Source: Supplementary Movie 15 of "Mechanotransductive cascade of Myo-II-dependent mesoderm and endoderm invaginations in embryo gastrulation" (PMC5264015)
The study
The authors work on living Drosophila embryos at gastrulation. They reduce chosen genes by injecting RNAi, in some experiments apply pulsed forces to ventral cells with injected magnetic liposomes and tiny magnets, and test how mechanical strain and genes such as snail and fog affect myosin II, its activator Rok, and tissue shape.

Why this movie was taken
It belongs to a Rok-GFP set: wild type, sna RNAi, sna RNAi with stimulation, and sna plus fog RNAi with stimulation. This is the sna RNAi embryo; its caption mentions no stimulation. Green is Rok-GFP (Rho-associated kinase), so brightness reports where Rok is. Single panel, spinning disc microscope. The view is presumably the ventral side (mesoderm), but the caption does not say so. The stated duration is 1400 s; with 100 frames in the file, this is about 14 s per frame if evenly spaced. No clock or scale bar is visible; the developmental time of the first frame is not given.

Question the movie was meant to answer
In an embryo with reduced snail, where is Rok in the cells over time, and do its distribution or the cells' shapes and positions change?

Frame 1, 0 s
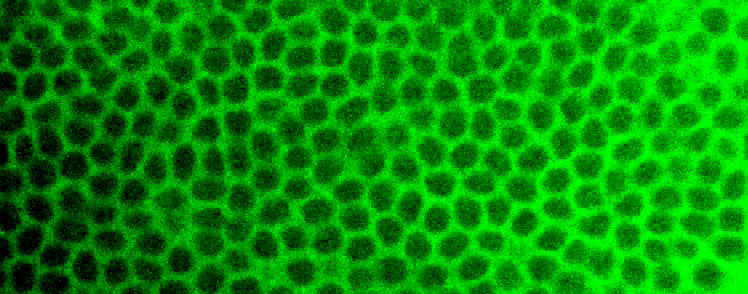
The embryo's surface here is a single-layered epithelium, formed when membrane furrows partition the syncytial blastoderm into cells; this view is presumably ventral, where the mesoderm forms. In wild-type embryos, Twist and Snail prepare these cells to fold inward. Secreted Fog signals through G-protein-coupled receptors and RhoGEF2 to Rho1, which recruits and activates Rok in the middle of the apical surface. Rok phosphorylates the myosin II regulatory light chain, and actomyosin pulses tug on adherens junctions and shrink the apices. Snail is needed for these pulses, so with snail reduced and, as far as the caption says, no force applied, the movie asks whether Rok still gathers medially and whether cells constrict.

At the start the tissue looks unconstricted: cells are of similar size, evenly packed, and show no furrow or aligned stretching. Rok-GFP is diffuse, filling a broad mesh around rounded dark areas, with no medial spots and no sharp junctional lines. The dark areas are probably nuclei excluding a mostly cytoplasmic Rok, which would place the focal plane below the apical surface, so apical Rok could be missed; Rok-poor cell centres are an alternative. The brightness rise toward one end crosses many cells smoothly and may reflect curvature or illumination rather than Rok recruitment.

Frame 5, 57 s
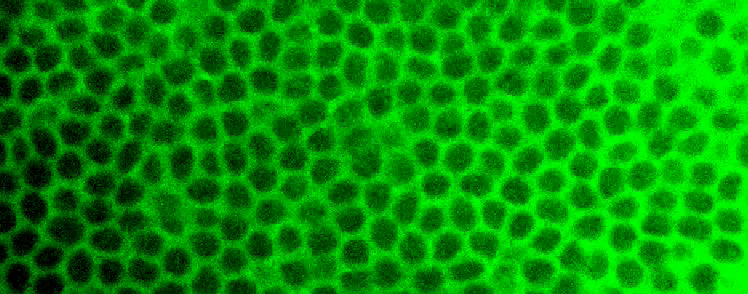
Over this first minute the epithelium stays unconstricted and Rok stays unrecruited, at least at this depth. Rok-GFP still fills the space around the dark centres as a diffuse mesh. It forms no lasting medial spots or sharp junctional lines, and one small bright fleck between cells is too isolated to count as recruitment.

The dark centres keep their arrangement while the whole field shifts by about one-seventh of a cell spacing, equally on both sides. Most of that shift comes in the last step, which is about four times the first and may cover a longer pause in recording. Cells converging on a ventral furrow would close up toward a midline, so this is drift of the embryo or the tissue as a whole.

Individual dark centres change slightly in outline, and about three times as many become paler as become darker. This fits nuclei moving a little along the apical–basal axis through the focal plane, which modestly supports the nuclear reading. The absence of medial Rok is what snail loss predicts, but a plane at nuclear depth cannot yet establish it.

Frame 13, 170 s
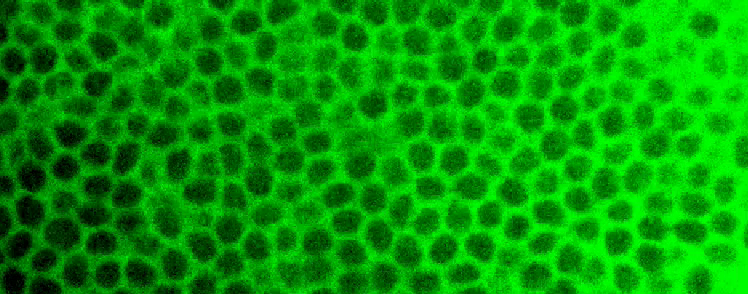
The sheet stays unconstricted through nearly three minutes, and what changes is mostly which nuclei lie in the focal plane. Rok-GFP remains a diffuse mesh, with no medial spots or junctional lines that persist. Neighbouring dark centres keep their spacing, and the sheet shifts together by only a small fraction of a cell diameter, so nothing shows cells converging on a furrow.

In the middle of the field and toward its dimmer end, more of the dark centres gradually fade toward the level of the surrounding cytoplasm, while others stay dark and round. Because their neighbours neither close in nor separate, the likeliest reading is that nuclei are shifting along the apical–basal axis, or the tissue is tilting slightly through the plane, so cytoplasm replaces nucleus in the section. Rok entering cell centres would also brighten them, but the fill is even and never exceeds the mesh, unlike compact medial recruitment. This strengthens the nuclear interpretation and still leaves the apical surface unseen.

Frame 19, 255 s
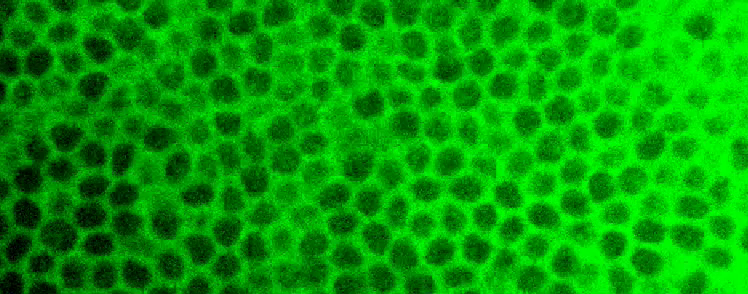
Over these 85 s the sheet still neither constricts nor recruits Rok visibly, and nuclei go on shifting in depth one by one. Toward the brighter end, a few already pale nuclei fade gradually until they almost match the Rok-GFP-filled cytoplasm, while immediate neighbours stay dark and about the same size. This cell-by-cell difference makes the tissue tilt suggested earlier a weaker explanation for these cells. Nuclei probably sit at staggered heights in the columnar cells; they may slide independently along the apical–basal axis, or the plane may drift past their ends, leaving only cytoplasm in the section where one departs.

In wild-type mesoderm, apical constriction drives cytoplasm and nuclei basally across the constricting domain. Here the fading is patchy, and the nuclei keep their spacing. The whole field slips together by a small fraction of a cell diameter, with no convergence on a midline. That fits a sheet without coordinated constriction, as expected when Snail is reduced, though Rok at the apical surface remains out of view.

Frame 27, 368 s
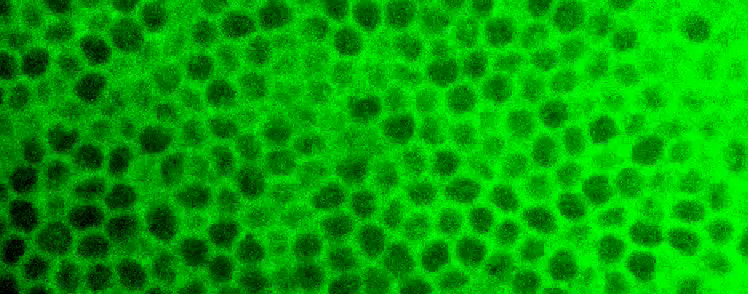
The sheet still does not constrict, but nuclei are now leaving this optical section regionally as well as singly. A broad patch from the dimmer end into mid-field has lost more of its dark centres, which fade gradually into the Rok-GFP-filled cytoplasm, while many nuclei around it stay dark and round. Near the brighter end, fading remains cell by cell, with a couple of already pale nuclei almost disappearing beside dark neighbours.

That clustering qualifies my earlier description of the fading as scattered, and makes slight tissue tilt or a local change in height plausible again alongside independent nuclear sliding. A coordinated basal shift of nuclei, as accompanies apical constriction in wild-type mesoderm, would also produce a patch. However, nuclei on either side of it keep their separation and move together by a small fraction of a cell diameter, so nothing draws them toward a midline.

Rok still forms no persistent medial spots or junctional lines at this depth; apical recruitment remains untested.

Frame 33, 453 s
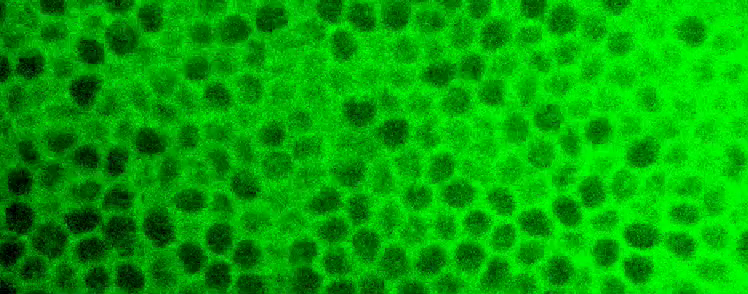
The sheet still shows no constriction, and the nuclei that were already partly out of this section continue to leave it. Toward the brighter end, several pale nuclei fade gradually until they nearly match the Rok-GFP-filled cytoplasm, while adjacent dark nuclei keep their contrast and size. The nucleus-poor patch in mid-field persists, but a few dark nuclei remain inside it. Such mixing suggests that neighbouring nuclei sit at different heights, so a small tilt or rise of the tissue would erase those whose ends barely reach the plane and spare the rest. Independent sliding of nuclei remains possible, and a single plane cannot show whether they move apically or basally.

The field moves at a nearly steady pace, by about one-seventh of a cell spacing in all. Nuclei toward the leading flank travel slightly farther than those on the other, so the sheet begins to widen very slightly across its short axis instead of closing toward a midline. Rok gathers into no lasting medial spots or junctional lines here, consistent with Snail loss but not proof of absent apical recruitment.

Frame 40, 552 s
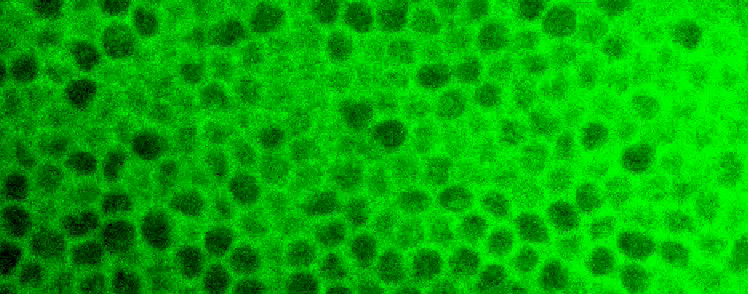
Nuclei continue to leave this section gradually, and the loss now forms a band running lengthwise through mid-field and into the brighter end; only about half as many nuclei stand out strongly as at the start. Several nuclei that were still distinct at 453 s grow pale, and already pale ones nearly merge with the Rok-GFP-filled cytoplasm. Along both long edges many nuclei stay dark, and a few persist inside the band.

The long shape fits the embryo's curved surface: a flat plane cuts cells on the crest and the flanks at different apical–basal levels, so a small rise or sinking of the tissue could empty the crest first. Nuclei moving together along a presumptive mesodermal strip would look similar, and one plane cannot separate the two.

The band does not narrow. Nuclei on its two sides shift the same way, but those on the leading flank go nearly twice as far, so the sheet widens by about 1% across the band. The cells are still not converging toward a furrow, and something may be drawing the tissue toward that flank. Rok builds no lasting medial spots or junctional lines at this depth.

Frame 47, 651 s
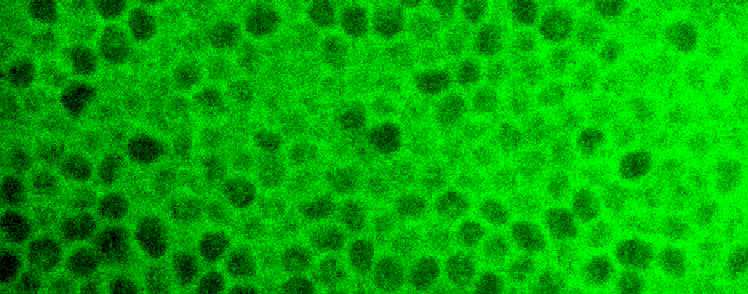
The sheet still does not constrict, and nuclei keep slipping out of this section, mainly along the mid-field band. One nucleus toward the brighter end stays distinct until about 608 s, then its dark profile shrinks to a small, uneven remnant, while its close neighbour stays dark and full-sized. A mid-field nucleus similarly pales and shrinks beside one that persists. A shrinking profile is expected when a plane cuts ever closer to a nucleus's rounded end. General entry of Rok into nuclei would more likely fade them at constant size, so movement in depth is better supported, though its direction remains unknown.

Nuclei on both sides of the band drift the same way, those on the leading flank about 1.6 times as far, so the sheet widens across the band by about 1%, opposite to furrow convergence.

The emptied band is the best view yet of cytoplasm away from the nuclei. In the study's wild-type Rok-GFP recording, nuclei also leave the section, and compact Rok clusters appear in the emptied region by about 8 minutes. Here, at nearly 11 minutes, the band stays smooth, without medial spots. That fits a failure of recruitment, but its depth and stage may not match the wild type's.

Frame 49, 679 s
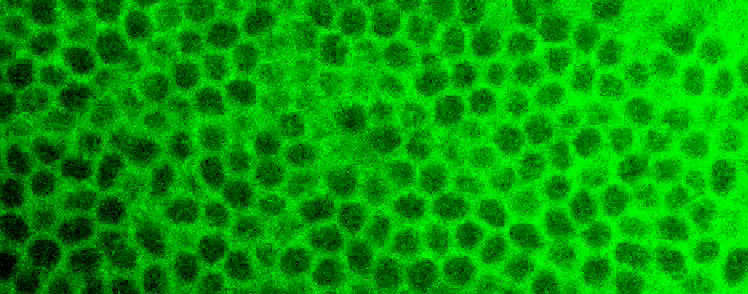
The nuclei missing from this section were still in their cells at another depth. They fade a little more by 665 s, then by 679 s about two-thirds of the profiles darken and nuclei reappear across nearly the whole field, though many are still pale and the mid-field is only partly refilled. About a hundred cells are unlikely to move their nuclei in step between consecutive images, after minutes of slow fading, so the focal plane was probably reset or the embryo jumped in depth. The earlier emphasis on nuclei sliding independently or moving as a strip now looks too strong: slow drift of the tissue relative to the plane, with nuclei at staggered heights, could explain much of the loss.

The refilled sheet shows closely packed, rounded nuclei, with no narrowing toward a midline. The slow widening of the sheet is not undone by this change of depth, which suggests that the tissue itself has stretched. Rok-GFP outlines the nuclei more sharply because cytoplasm is squeezed between them, not necessarily because junctions recruit Rok. No medial spots appear, but this plane again cuts nuclei, so apical Rok stays untested.

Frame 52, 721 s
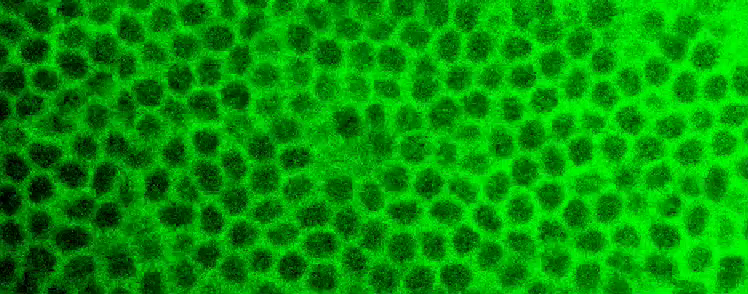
Staggered nuclear heights best explain this interval, and the sheet still shows no constriction. By 707 s, the next distinct image after 679 s, many formerly pale nuclei, especially toward the brighter end, have become darker and rounder, while a smaller number pale, including one neighbour that shrinks to a smaller profile that persists at 721 s. A few mid-field nuclei also disappear. A plane moving through nuclei at different heights would deepen its cut through some and leave others, so a second abrupt refocus or jump in depth is likely.

Between 707 and 721 s the sheet moves by almost one-fifth of a cell spacing, about four times a usual step, and its sideways widening in that step is larger by a similar factor. A displaced embryo would shift without stretching more, so a pause in recording is the likelier cause, and this step probably covers more time than its label. Nuclei on both sides of mid-field move the same way and do not converge toward a furrow. Rok-GFP brightens no nuclear centres as compact spots and still fills the cytoplasm between nuclei. Snail loss predicts this lack of recruitment, but the apical cortex remains out of view.

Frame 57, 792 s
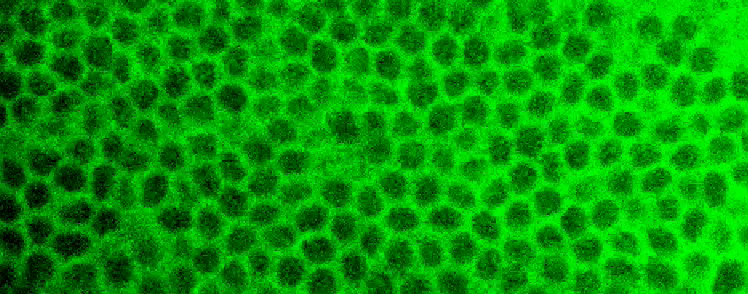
The sheet remains unconstricted, and after the earlier abrupt changes in depth its nuclei settle back into small, cell-by-cell changes. Toward the brighter end, one nucleus narrows by 764 s and stays narrow to 792 s, while adjacent nuclei keep their size. This again fits nuclei at staggered heights, with the plane passing near the end of one and through the middle of others, although a small change in nuclear shape is possible. The nucleus-poor mid-field patch persists.

Nuclei on both sides of mid-field shift the same way, but those on the leading flank go about 1.7 times as far, so the sheet widens by another 1% and does not converge. In the study's wild-type Rok-GFP recording, a dense band of medial Rok already marks the constricting midline by this time and the furrow closes by about 18 minutes. More than 13 minutes without narrowing is therefore consistent with Snail loss, but the two embryos may start at different stages. Rok-GFP remains cytoplasmic around the nuclei, with no lasting compact spots in this subapical section.

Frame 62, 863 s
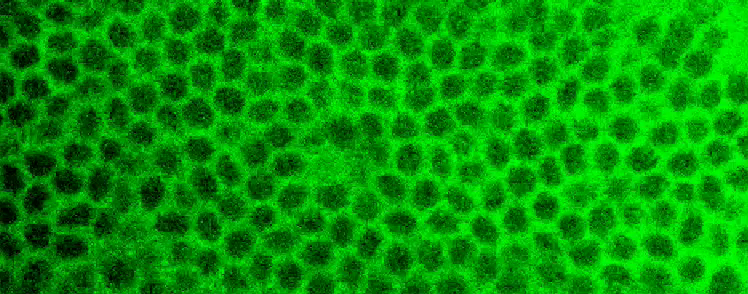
Nuclear height, rather than constriction, still accounts for what changes. Between 792 s and the next distinct image at 820 s, many nuclei change their profiles at once. Toward the brighter end, some pale nuclei become distinct while a dark neighbour narrows and has faded by 834 s, remaining pale to 863 s. Mixed gains and losses in one step, with gains ahead, fit another small jump in depth through staggered nuclei, and are too synchronous for independent migration.

In mid-field, nuclei return on one side of the nucleus-poor patch, leaving a compact area a few cells across filled with Rok-GFP. Several nuclei there may lie at another depth. The signal is diffuse and spans cells, so it is not medial apical Rok. Because the patch's outline changes with the section, its earlier lengthwise band shape is weak evidence for a mesodermal strip.

Nuclei on both sides drift slightly together, with only a trace more movement on the leading flank. The sheet is not converging, as reduced Snail predicts, but apical Rok remains unseen.

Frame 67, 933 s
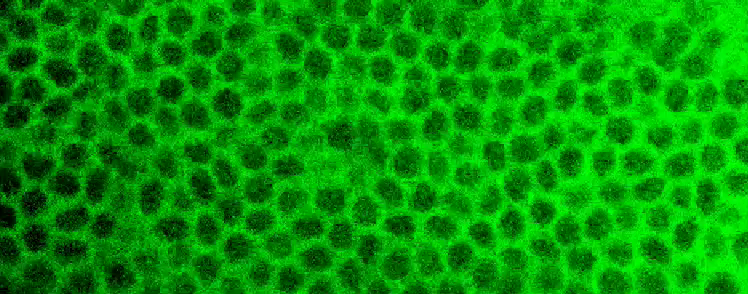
The nuclei resume the slow loss from this section that followed earlier depth jumps, and the sheet still does not constrict. Around the mid-field patch, several nuclei that were distinct at 863 s grow pale, so its edge blurs into the neighbouring cells. Toward the brighter end, one pale nucleus instead becomes clearer while another, a few cells away, fades toward the Rok-GFP-filled cytoplasm. Such mixed, gradual changes, only slightly in favour of loss, fit a slow drift in depth through staggered nuclei, perhaps with some movement of individual nuclei. The patch's shifting outline again argues that it marks nuclear height rather than a stable group of Rok-rich cells.

Nuclei across the field drift the same way at a steady pace, by about one-eighth of a cell spacing, and those on the leading flank again travel farther. The sheet therefore widens by nearly another 1% and does not close. Rok-GFP forms no lasting compact spots at this depth. Continued absence of convergence is what Snail loss predicts, but apical Rok remains untested.

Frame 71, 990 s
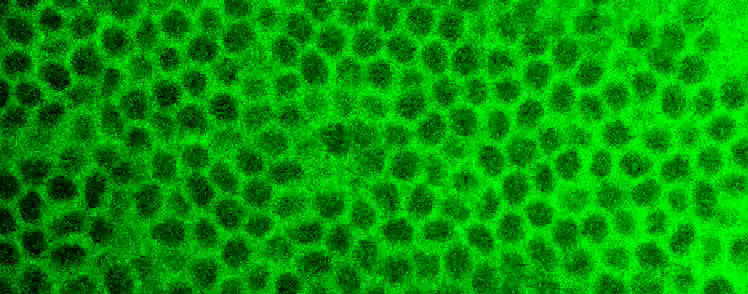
Nuclei keep slipping out of this section a few at a time, now most clearly toward the dimmer end, and the sheet still does not constrict. One nucleus there pales almost at once and has nearly merged with the Rok-GFP-filled cytoplasm by 990 s. A close neighbour is dark and round at 947 s, then pales and flattens to a small remnant over the next two images, while the nuclei beside it stay distinct.

Such staggered timing again fits the plane nearing the ends of nuclei at different heights, with some individual nuclear movement possible. These losses extend the nucleus-poor zone from mid-field toward the dimmer end, so some lengthwise pattern persists. Embryo curvature or a shared shift of nuclei along a strip could each produce it.

Nuclei on both sides of that zone drift the same way by a fraction of a cell diameter, slightly farther on the leading flank, and do not close over it, unlike a forming furrow. Rok-GFP stays diffuse, without lasting compact spots, and apical Rok remains unseen.

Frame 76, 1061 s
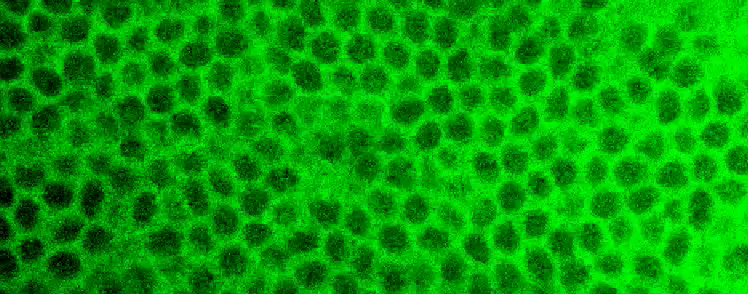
The sheet still does not constrict, and its nuclei trade places in this section, with losses ahead of gains. Mid-field nuclei give mixed evidence: one becomes distinct from about 1018 s and remains so, while its close neighbour pales and a row of already pale nuclei beside them almost merges with the Rok-GFP-filled cytoplasm. Toward the brighter end, one nucleus sharpens around 1018–1032 s and is pale again by 1061 s, while most around it keep their contrast. Such a reversible change is unlike Rok steadily entering a nucleus or a sustained basal shift. It fits staggered nuclei crossing a slightly wavering plane, perhaps with small movements of their own.

More than half of the interval's drift, and the largest share of its fading, falls in the last step, where the sheet moves almost three times the usual distance and widens in proportion. A pause in recording would do this. Nuclei on both sides of mid-field move the same way and do not close on a midline. Rok-GFP forms no lasting compact spots at this depth, which is consistent with Snail loss but leaves the apical cortex untested.

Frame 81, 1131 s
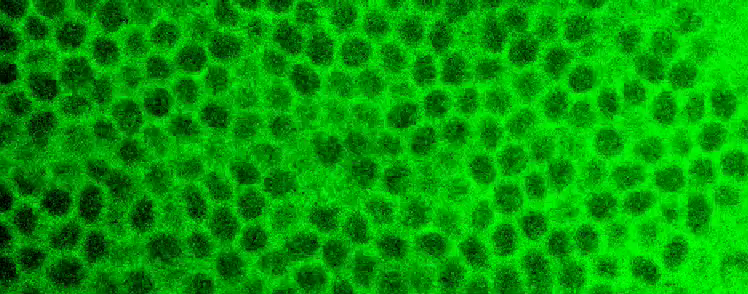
The sheet remains unconstricted almost 19 minutes into the movie, and its nuclei still pass in and out of this section in both directions, though more fade than darken. By 1103 s, one flattened nucleus toward the dimmer end has become broader and rounder, as if cut nearer its middle, while its elongated neighbour pales and then darkens again by 1131 s. Another nucleus nearby fades toward the Rok-GFP-filled cytoplasm.

Inside the mid-field patch, a blurred nucleus becomes a distinct round profile and stays so, while another a few cells away almost disappears. One returning nucleus does not rule out a modest net shift there, but staggered heights and a drifting plane, perhaps with small nuclear movements, remain the likeliest cause.

Nuclei on both sides of mid-field shift the same way by a fraction of a cell diameter, nearly twice as far on the leading flank, so no furrow gathers them and the sheet goes on widening. In the study's wild-type Rok-GFP recording, the furrow has closed by about this time. Rok-GFP here stays diffuse between nuclei, without lasting compact spots. This fits Snail loss, but the apical cortex is still unseen.

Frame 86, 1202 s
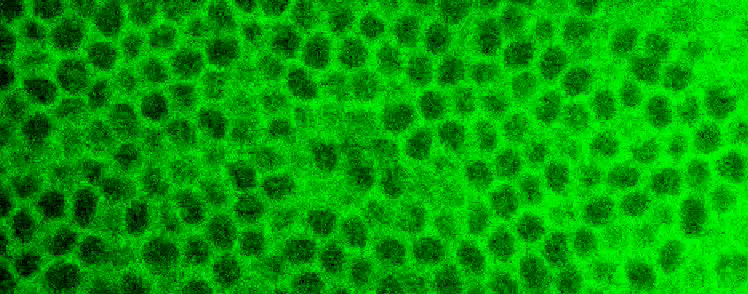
The sheet passes 20 minutes without constricting, and nuclei again leave this section slowly, with only a slight excess of losses over gains. In and around the mid-field patch, several nuclei that were already pale nearly merge with the Rok-GFP-filled cytoplasm by 1202 s, while darker ones at the patch edge persist. Toward the dimmer end, a flattened, pale nucleus gradually disappears, yet a larger one nearby darkens by 1145 s and stays distinct. These mixed changes still fit staggered nuclei crossing a slowly drifting plane, perhaps with small movements of their own. A modest net shift of nuclei in the patch cannot be excluded, in either direction.

Nuclei on both sides of the patch move the same way by a small fraction of a cell diameter, about twice as far on the leading flank, so no midline gathers them and the sheet widens a little more. Rok-GFP fills the patch diffusely, without lasting compact spots. Sustained failure to converge fits Snail loss, but only an apical section could show whether Rok recruitment also fails.

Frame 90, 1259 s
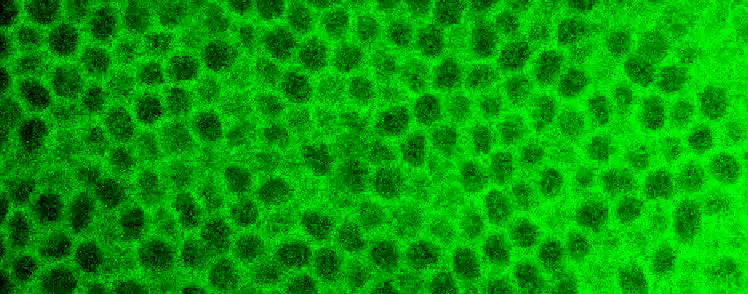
The sheet is still unconstricted at 21 minutes, and its nuclei are again leaving this section faster than they return. In the mid-field patch, a nucleus that was a faint smudge at 1202 s gradually becomes a distinct round profile by 1259 s, and a pale one at the patch edge also sharpens. Meanwhile, a dark nucleus on the brighter side of the patch narrows and its neighbour pales. Farther toward that end, one pale nucleus holds until about 1244 s, then shrinks to a faint remnant beside an elongated nucleus that persists. Over the field, about five nuclei pale for each one that darkens.

The few opposite changes fit staggered nuclei crossing a slowly moving plane, perhaps with small movements of their own. The net loss leaves open a modest shared shift of nuclei as well, but nothing separates it from drift of the section.

Nuclei on both sides of the patch drift the same way by a fraction of a cell diameter, farther on the leading flank, without closing in. Rok-GFP stays diffuse between them, with no lasting compact spots. Reduced Snail predicts this failure to converge, but apical Rok is still out of view.

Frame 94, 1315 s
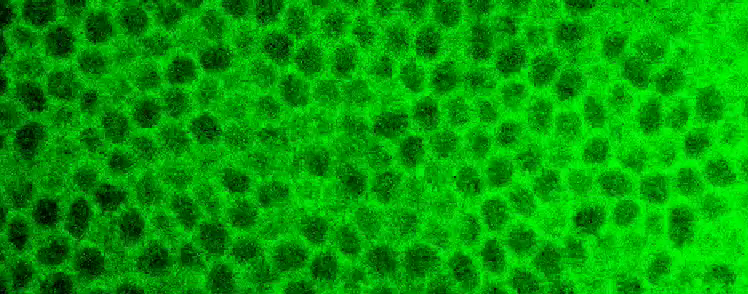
The sheet is still unconstricted near the end of the movie, and its nuclei keep exchanging places in this section, with more fading than returning. Beside the mid-field patch, two neighbouring nuclei that were pale but round at 1259 s fade by 1287 s and nearly merge with the Rok-GFP-filled cytoplasm by 1315 s, while the darker nucleus next to them persists. Toward the brighter end, the nucleus reduced to a remnant beside its elongated neighbour partly returns as a pale oval. That reversal fits a nuclear end grazing a slightly moving plane better than lasting Rok entry or a one-way basal shift.

Only two distinct images fall in this interval, because some frames repeat the one before, so changes here can be timed to about 28 s at best.

Nuclei on both sides of the patch drift the same way, about 1.5 times as far on the leading flank, without converging. Rok-GFP forms no lasting compact spots, as Snail loss predicts, but apical Rok remains unseen.

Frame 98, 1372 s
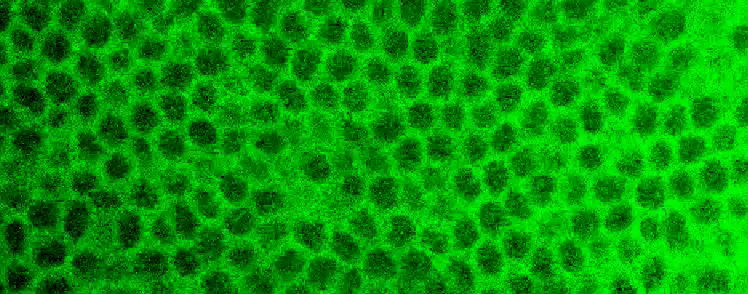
The nuclei that had slipped out of this section were still in their cells. They go on fading slightly to 1329 s, then return in two successive images, at 1358 and 1372 s, in which more profiles darken than fade across the field. Toward the brighter end, pale or shrunken nuclei become round, distinct profiles between neighbours that stay dark. So many cells returning together again fits a shift of focal depth rather than coordinated nuclear migration, but the return is smaller and more gradual than at 679 s.

The nucleus-poor zone stretching toward the dimmer end partly refills, leaving a smaller mid-field patch, so the lengthwise strip pattern I raised at 990 s looks mostly like an effect of section depth.

After almost 23 minutes the nuclei remain closely packed, and those on both sides of the patch shift slightly the same way, with no midline convergence. Rok-GFP stays diffuse in the cytoplasm between them, without compact medial spots. Failure to constrict fits reduced Snail, but this section through nuclei cannot show whether apical Rok recruitment failed too.

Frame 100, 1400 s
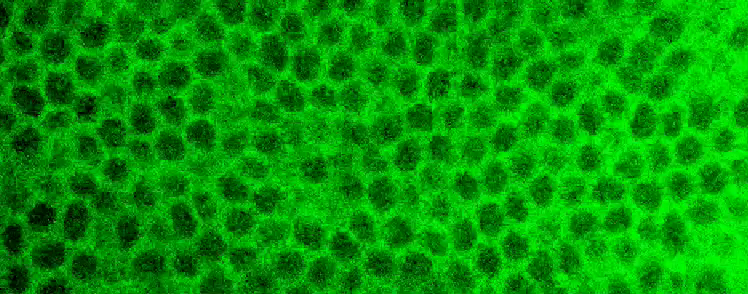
The sheet ends the movie unconstricted, with nuclei still exchanging places in this section. Between 1372 s and the last distinct image at 1400 s, toward the brighter end, several nuclei pale and one narrows, while a previously pale neighbour becomes darker and more compact. Some mid-field nuclei recovered at 1372 s also fade again. Such mixed changes fit staggered nuclei crossing a slightly shifted plane, so the refilling at 1372 s was not a lasting return of nuclei to one level.

Nuclei on both sides of mid-field move together by only a small fraction of a cell diameter. Over 23 minutes they drifted nearly three cell spacings without gathering toward a midline; instead the sheet widened across its short axis by about 12% and shortened along the other by about 2%. Failure to gather is what reduced Snail predicts, since snail mutants lack even pulsed apical myosin (PMC7054018). Rok-GFP remains diffuse between nuclei, with no lasting medial spots. The movie thus supports a failure to fold, if this is ventral tissue at the folding stage, but without an apical section it cannot show that Rok recruitment failed.

